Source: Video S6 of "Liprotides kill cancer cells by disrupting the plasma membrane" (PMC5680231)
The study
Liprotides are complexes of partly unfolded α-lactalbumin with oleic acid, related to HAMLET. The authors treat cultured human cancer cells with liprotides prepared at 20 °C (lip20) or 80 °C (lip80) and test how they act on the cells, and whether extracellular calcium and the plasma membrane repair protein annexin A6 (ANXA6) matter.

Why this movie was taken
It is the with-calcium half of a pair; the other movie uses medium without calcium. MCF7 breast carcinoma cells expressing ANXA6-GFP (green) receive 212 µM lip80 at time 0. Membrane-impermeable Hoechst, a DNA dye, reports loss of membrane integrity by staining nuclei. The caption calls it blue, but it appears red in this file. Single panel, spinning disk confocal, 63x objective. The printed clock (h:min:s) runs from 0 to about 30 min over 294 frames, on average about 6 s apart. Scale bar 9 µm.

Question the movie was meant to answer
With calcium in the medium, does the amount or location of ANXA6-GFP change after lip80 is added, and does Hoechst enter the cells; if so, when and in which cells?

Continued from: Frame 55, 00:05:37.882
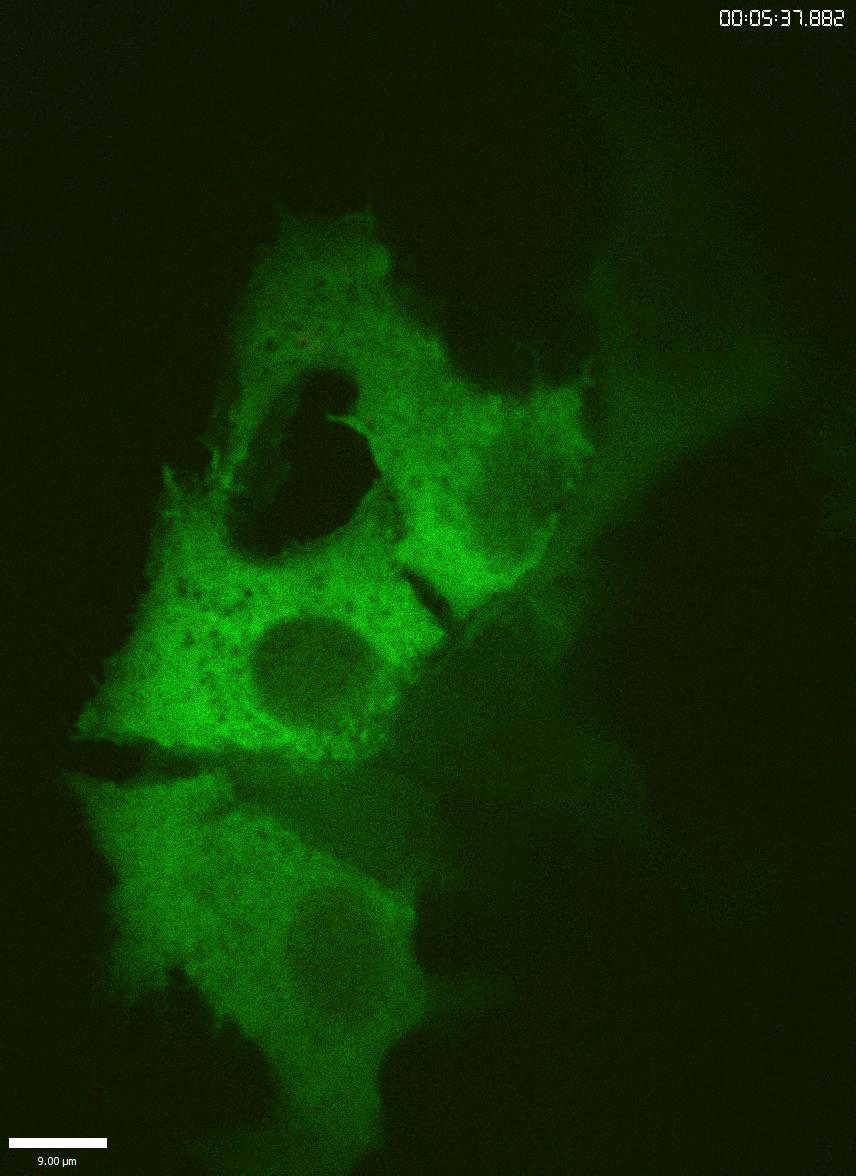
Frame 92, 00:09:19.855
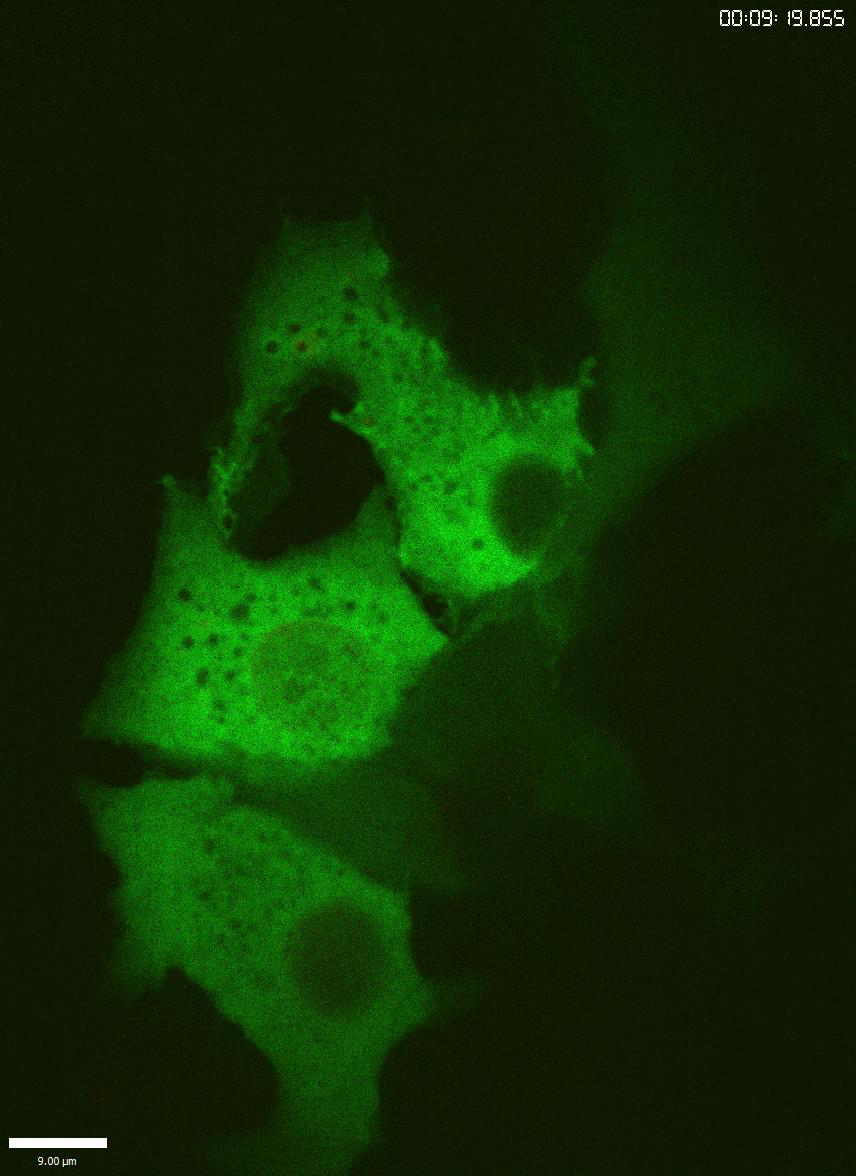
The middle cell is the first to respond clearly: ANXA6 enters its nucleus. From about 6:02 the dark nucleus fills almost to cytosolic brightness within a minute, keeping its position and outline while the cytosol dims, as expected if existing protein redistributes. Focus alone is unlikely, because the upper and lowest nuclei stay dark and become sharper. The nucleus of the dim neighbour beside the upper cell fills in the same way just after 9:00, in about 20 seconds. ANXA6 is too large to diffuse readily through intact pores, so the nuclear envelope or its pores have probably become leaky, perhaps after calcium entry.

Hoechst starts to rise in the middle nucleus at about six minutes too, as ANXA6 enters, and becomes speckled and stronger toward the nuclear edge; the lowest cell's nucleus gains a weaker tint while still excluding ANXA6. These membranes are probably starting to admit small molecules while retaining ANXA6.

Vesicles that exclude ANXA6 swell into rounder, larger vacuoles in all three cells, which now favours real swelling over refocusing. The middle cell loses its fine edge extensions. Small ANXA6-bearing rings at the gap's border and in the cleft may be blebs or early local recruitment, but no continuous rim forms.

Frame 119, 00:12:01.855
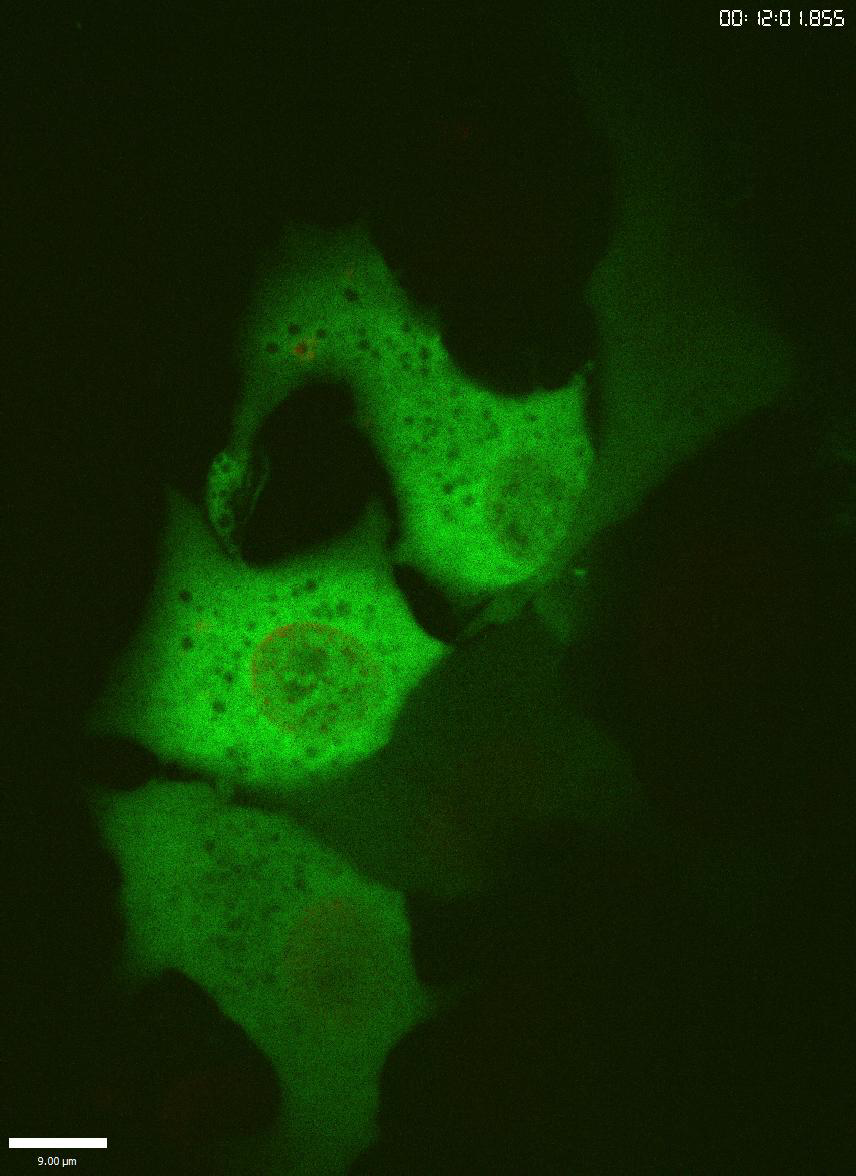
Loss of the nuclear barrier to ANXA6 now reaches the other two bright cells almost together. The lowest cell's nucleus fills first, within about 20 seconds and by 10:02, and the upper cell's floods over the next moments, mostly by 10:14. The adjacent cytosol dims in both, as expected if existing protein redistributes, and the dim neighbour beside the middle cell shows a smaller shift of the same kind. Leaky pores or a leaky envelope, perhaps following calcium entry, remain my guess.

Hoechst entry is related but not locked to this step. In the upper cell the dye begins to collect along one side of the nucleus as ANXA6 floods in, whereas the lowest nucleus was tinted before its barrier failed. Dye builds steadily in the middle nucleus, mainly along its edge, probably on peripheral heterochromatin, and appears faintly in the dim neighbour beside the middle cell and in nearly ANXA6-GFP-negative cells. The cells still retain ANXA6, arguing against large plasma membrane holes. Dark patches inside the middle nucleus are probably nucleoli or compact chromatin excluding it.

The upper cell loses its spiky extensions and smooths its edges, and the cleft with the middle cell widens, suggesting cortical reorganisation or retraction. Still no continuous ANXA6 rim forms.

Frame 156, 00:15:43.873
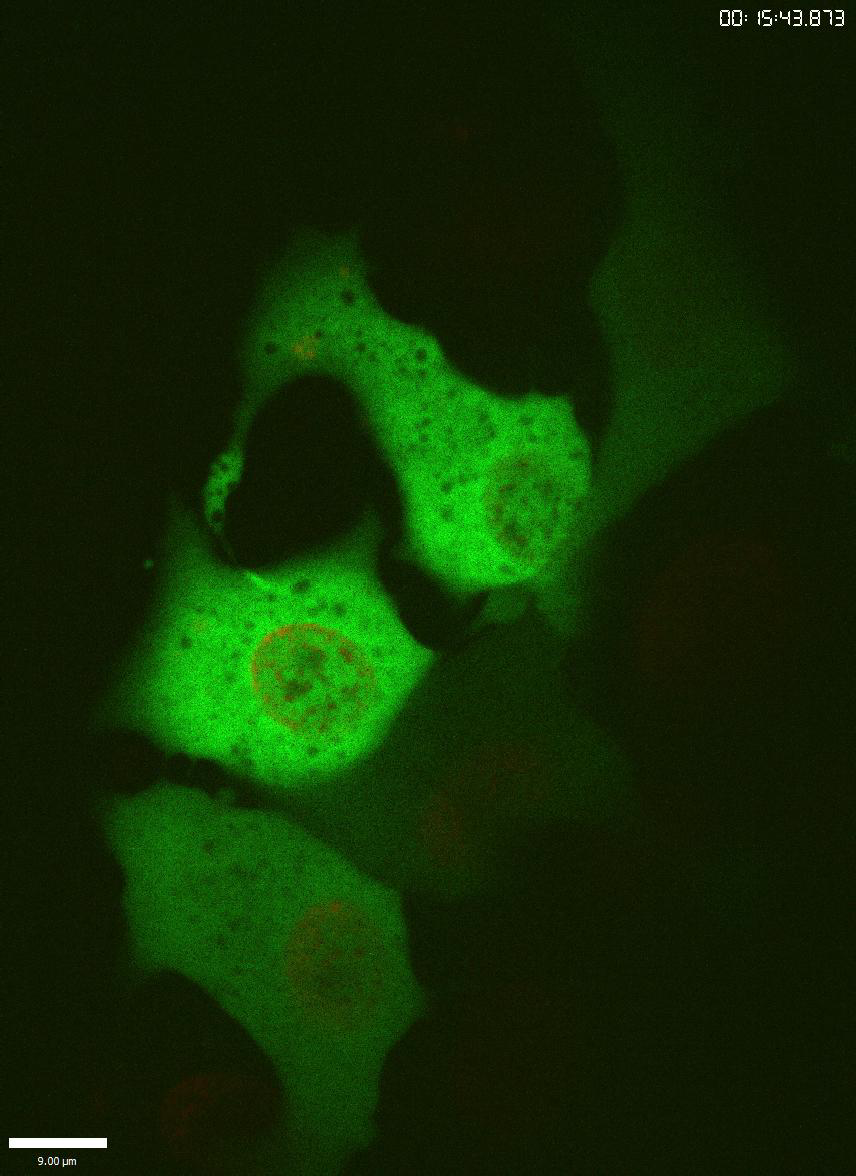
Plasma membrane leakiness to Hoechst keeps growing across the cell group. In the middle cell, the dye builds steadily into a distinct nuclear rim with internal clumps, probably heterochromatin at the envelope and around nucleoli. The lowest and upper nuclei and that of the dim neighbour beside the middle cell strengthen at a similar relative pace, each gaining roughly 70 to 80% in under four minutes, and nuclei of cells with little or no visible ANXA6-GFP become easier to see. Leakage is therefore not confined to strong expressers, though endogenous ANXA6 is invisible here; the strongest staining so far is in a cell with abundant ANXA6-GFP. A gradual rise over minutes, with cytosolic ANXA6 retained, fits small or transient leaks better than rupture.

From about 14 minutes, ANXA6 concentrates in a short streak on the middle cell's edge, where the upper cell's thin process meets it. This may be local recruitment to stressed membrane, but a membrane fold could look similar; no general rim forms. The middle cell also draws back its tip beside the cleft, and the upper cell retracts a corner, consistent with weakening adhesion.

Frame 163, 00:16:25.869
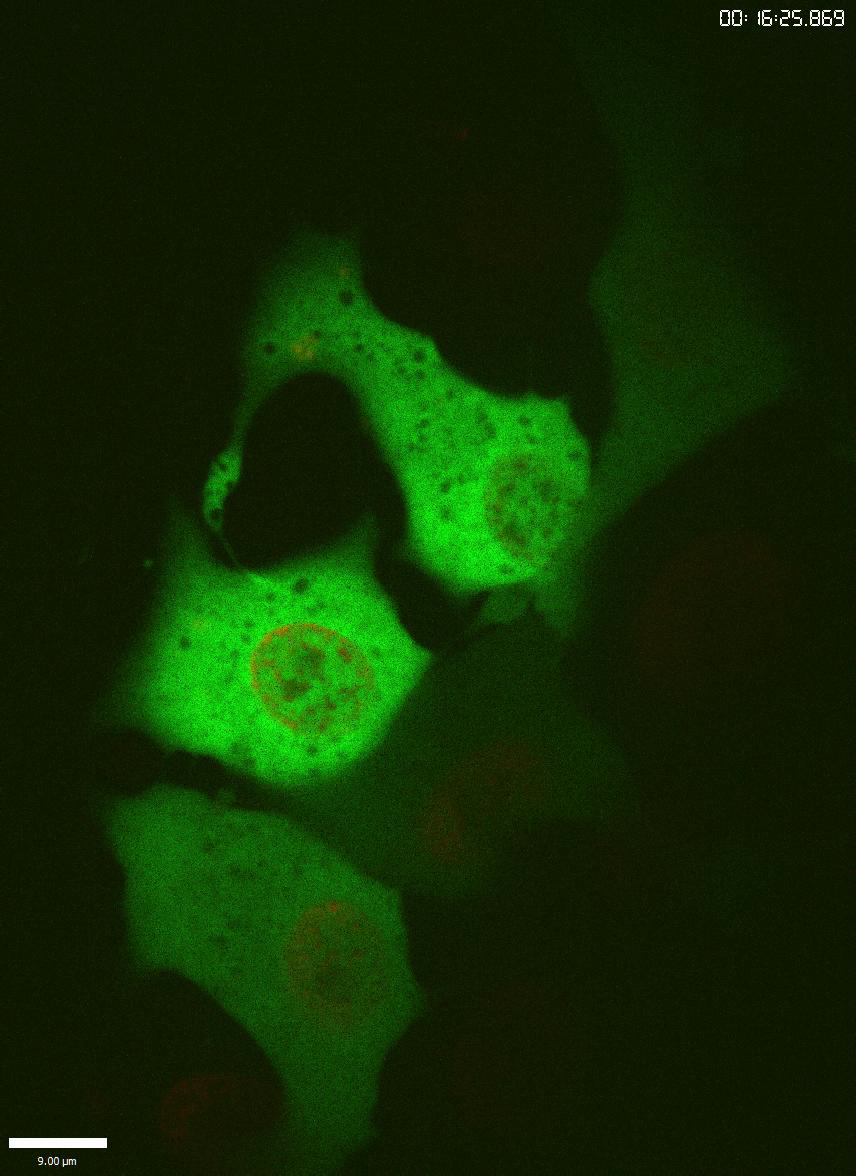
The middle cell loses most of its ANXA6 streak where the upper cell's thin process touches it: within about 40 seconds the streak shortens and fades to a small remnant, while the process stays attached by a fine thread. If this was recruitment, local calcium probably fell and released ANXA6 from the phospholipids, as expected when a small leak reseals. A membrane fold that flattened as tension on the process changed would look the same, so this is not proof of repair. No rim or cap replaces it.

Hoechst continues to accumulate slowly, slightly sharpening the rim and clumps in the middle nucleus and the rim of the nearly ANXA6-GFP-negative cell beside the lowest cell. Any local repair is therefore not enough to stop dye entry across the group. ANXA6 stays in cytosol and nucleus without obvious loss, which still argues against large plasma membrane holes. Vacuoles and cell outlines otherwise change little.

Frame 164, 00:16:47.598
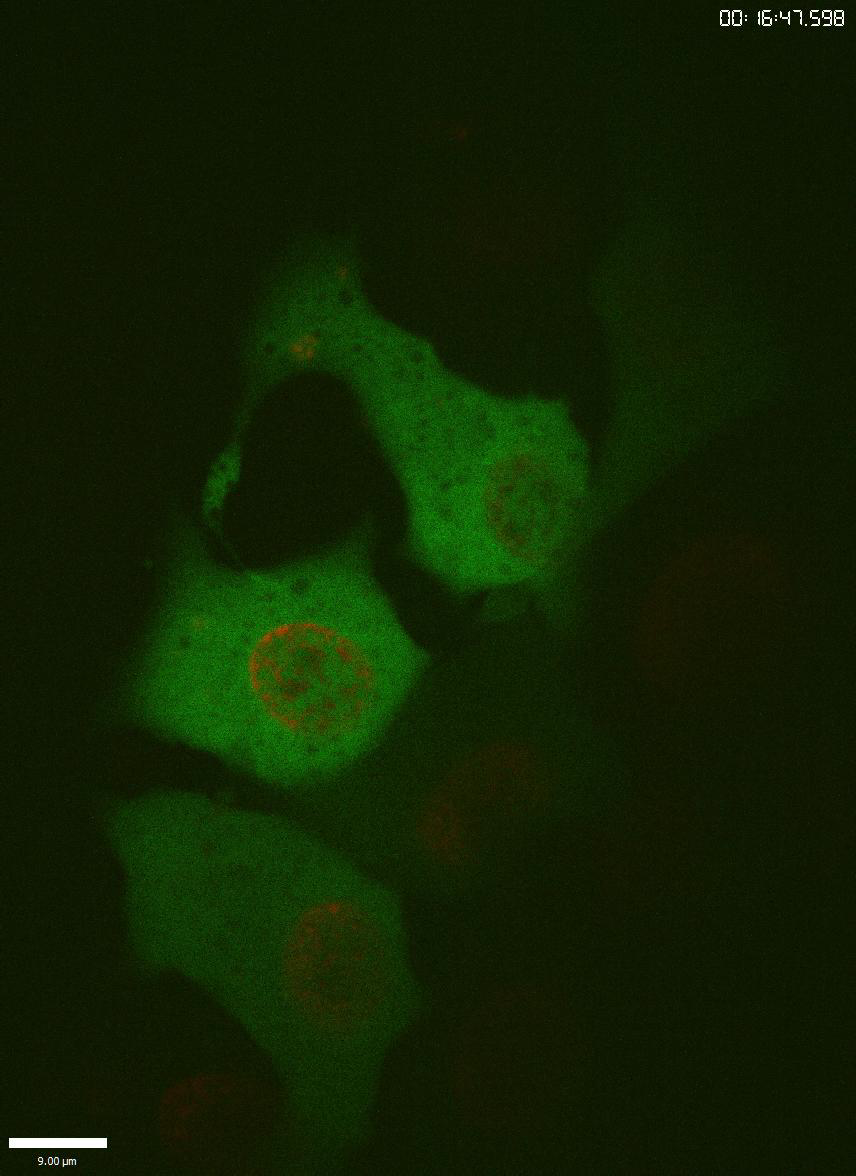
The cells probably have not changed much in these 22 seconds. ANXA6-GFP loses about half its brightness, but it does so in all three bright cells, the dim neighbours and the upper cell's thin process, with cytosol and nuclei falling together. Leakage through plasma membrane holes would be expected to start at different times in different cells, as Hoechst entry did, so a drop in illumination or detection, the reverse of the earlier jumps, is more likely.

ANXA6 keeps its distribution: it fills cytosol and nuclei, avoids the vacuoles, and forms no rim or cap. A small remnant of the middle cell's streak persists where the upper cell's process meets it.

Hoechst now stands out more clearly on the middle cell's nuclear rim and clumps, and in the lowest and upper nuclei. Much of this comes from weaker overlapping GFP, although slow dye entry probably continues, since the nearly GFP-negative nuclei also stay stained. Cell outlines and contacts hold, with no sign of abrupt rupture.

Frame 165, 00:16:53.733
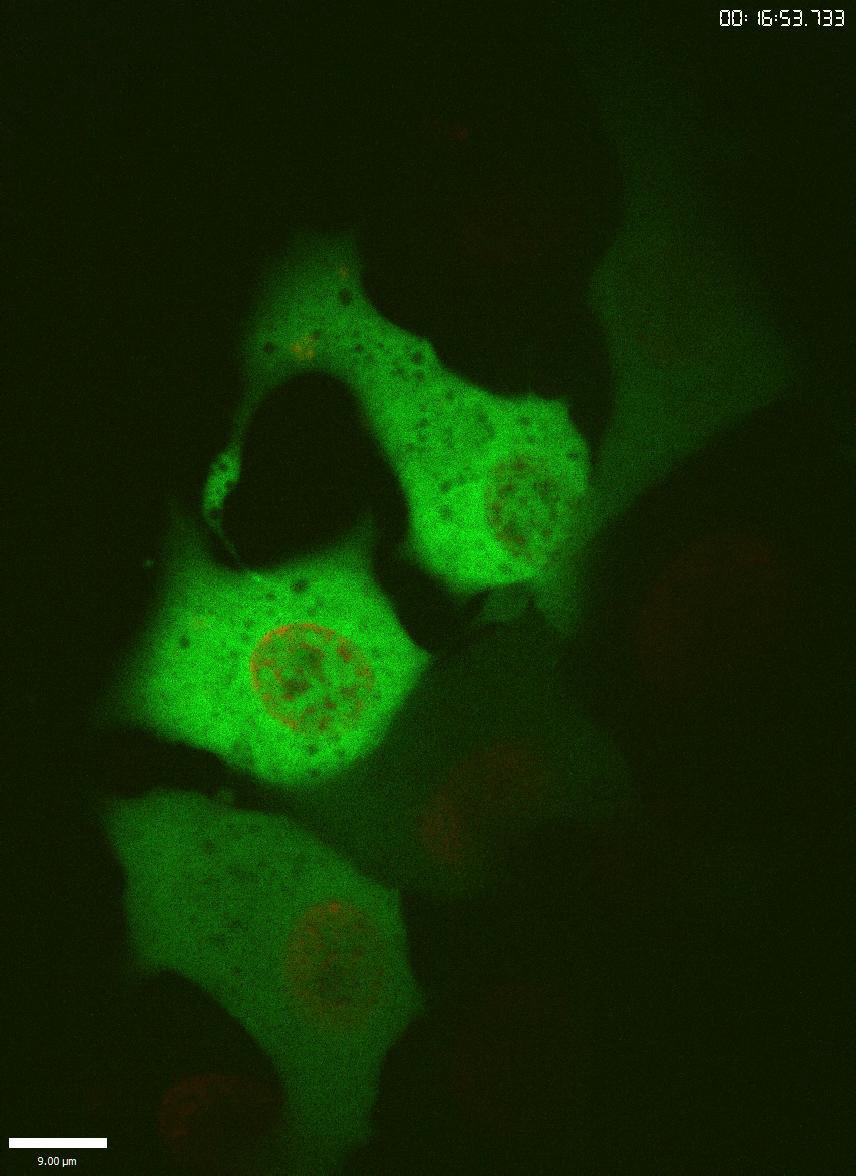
The cells have probably not changed in these six seconds: ANXA6-GFP roughly doubles in every expressing cell, dim neighbours and the upper cell's thin process included, with cytosol and nuclei rising together. New synthesis cannot be this fast, and recruitment would redistribute the protein. This third shared jump, which reverses the preceding dimming, strengthens the case for a change in illumination or detection and shows that the cells had not lost their ANXA6.

The stronger signal confirms that ANXA6 still fills cytosol and nuclei and is excluded from vacuoles, including those in the swollen part of the thin process. Several dark patches in the middle nucleus coincide with Hoechst clumps, which supports compact chromatin excluding ANXA6; the larger, weakly stained ones are more likely nucleoli. Only the small remnant persists at the process contact, with no rim or cap.

Hoechst stays in the same nuclei without a clear increase. Its lower contrast under brighter GFP fits the earlier caution about overlap.

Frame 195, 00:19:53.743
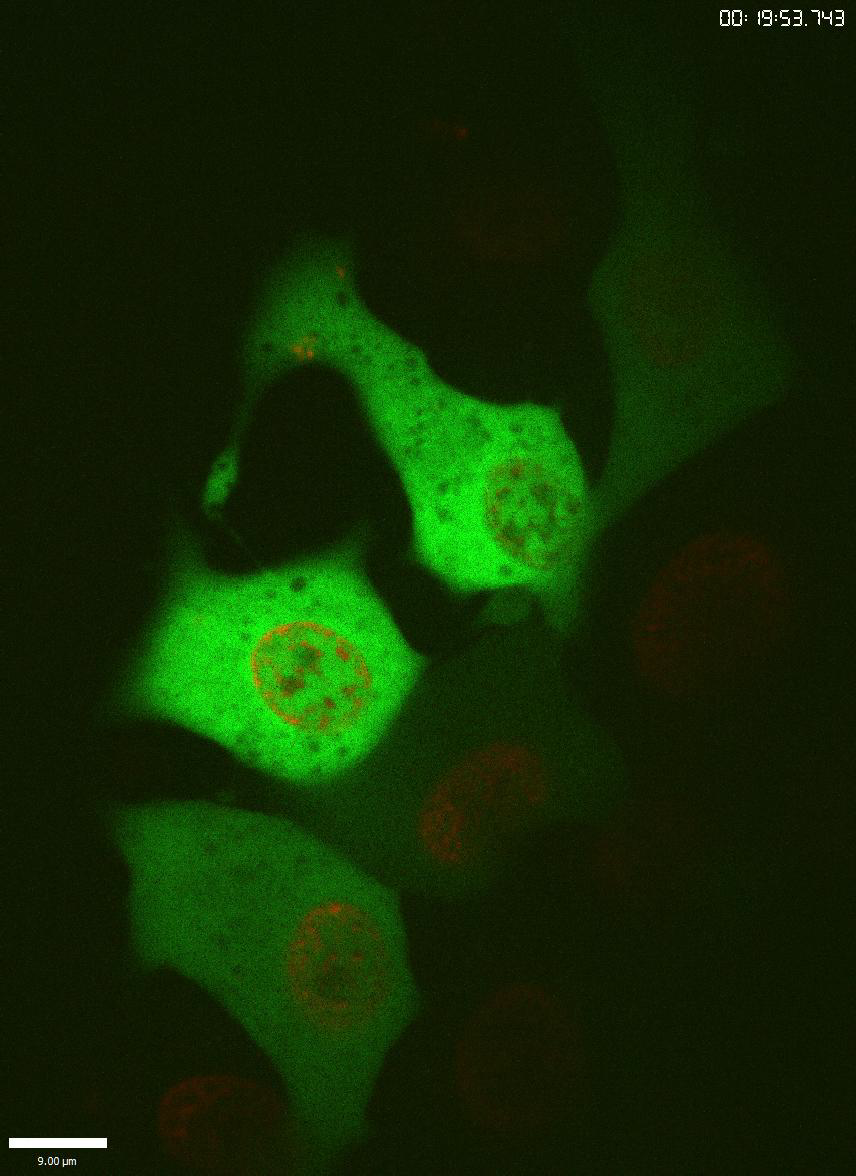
The cells are letting in more Hoechst across the whole group, and this is real dye entry, because ANXA6-GFP brightness holds nearly steady while the nuclei brighten gradually over three minutes. The middle, upper and lowest nuclei gain roughly half again, the elongated nucleus of the dim neighbour beside the middle cell about doubles, the large nucleus of the nearly GFP-negative cell beside it gains clearly, and faint nuclei emerge in further cells with little ANXA6-GFP. With no abrupt jump in any cell, small, persistent leaks still fit best, with dye accumulating as it binds DNA. Abundant ANXA6-GFP clearly does not keep the dye out: the middle cell, among the brightest expressers, still has the strongest staining. Whether it slows entry cannot be told from so few cells.

ANXA6 stays in cytosol and nuclei, with no rim or cap, so plasma membrane holes are probably still too small or brief to lose it. Its dark exclusions in the middle and upper nuclei sharpen beside Hoechst clumps, possibly as chromatin compacts, though focus may contribute. The streak remnant at the process contact disappears while a fine thread persists, and the upper cell's edge smooths further. Many vacuoles in the upper and lowest cells look smaller or fainter, through shrinkage or focus drift.

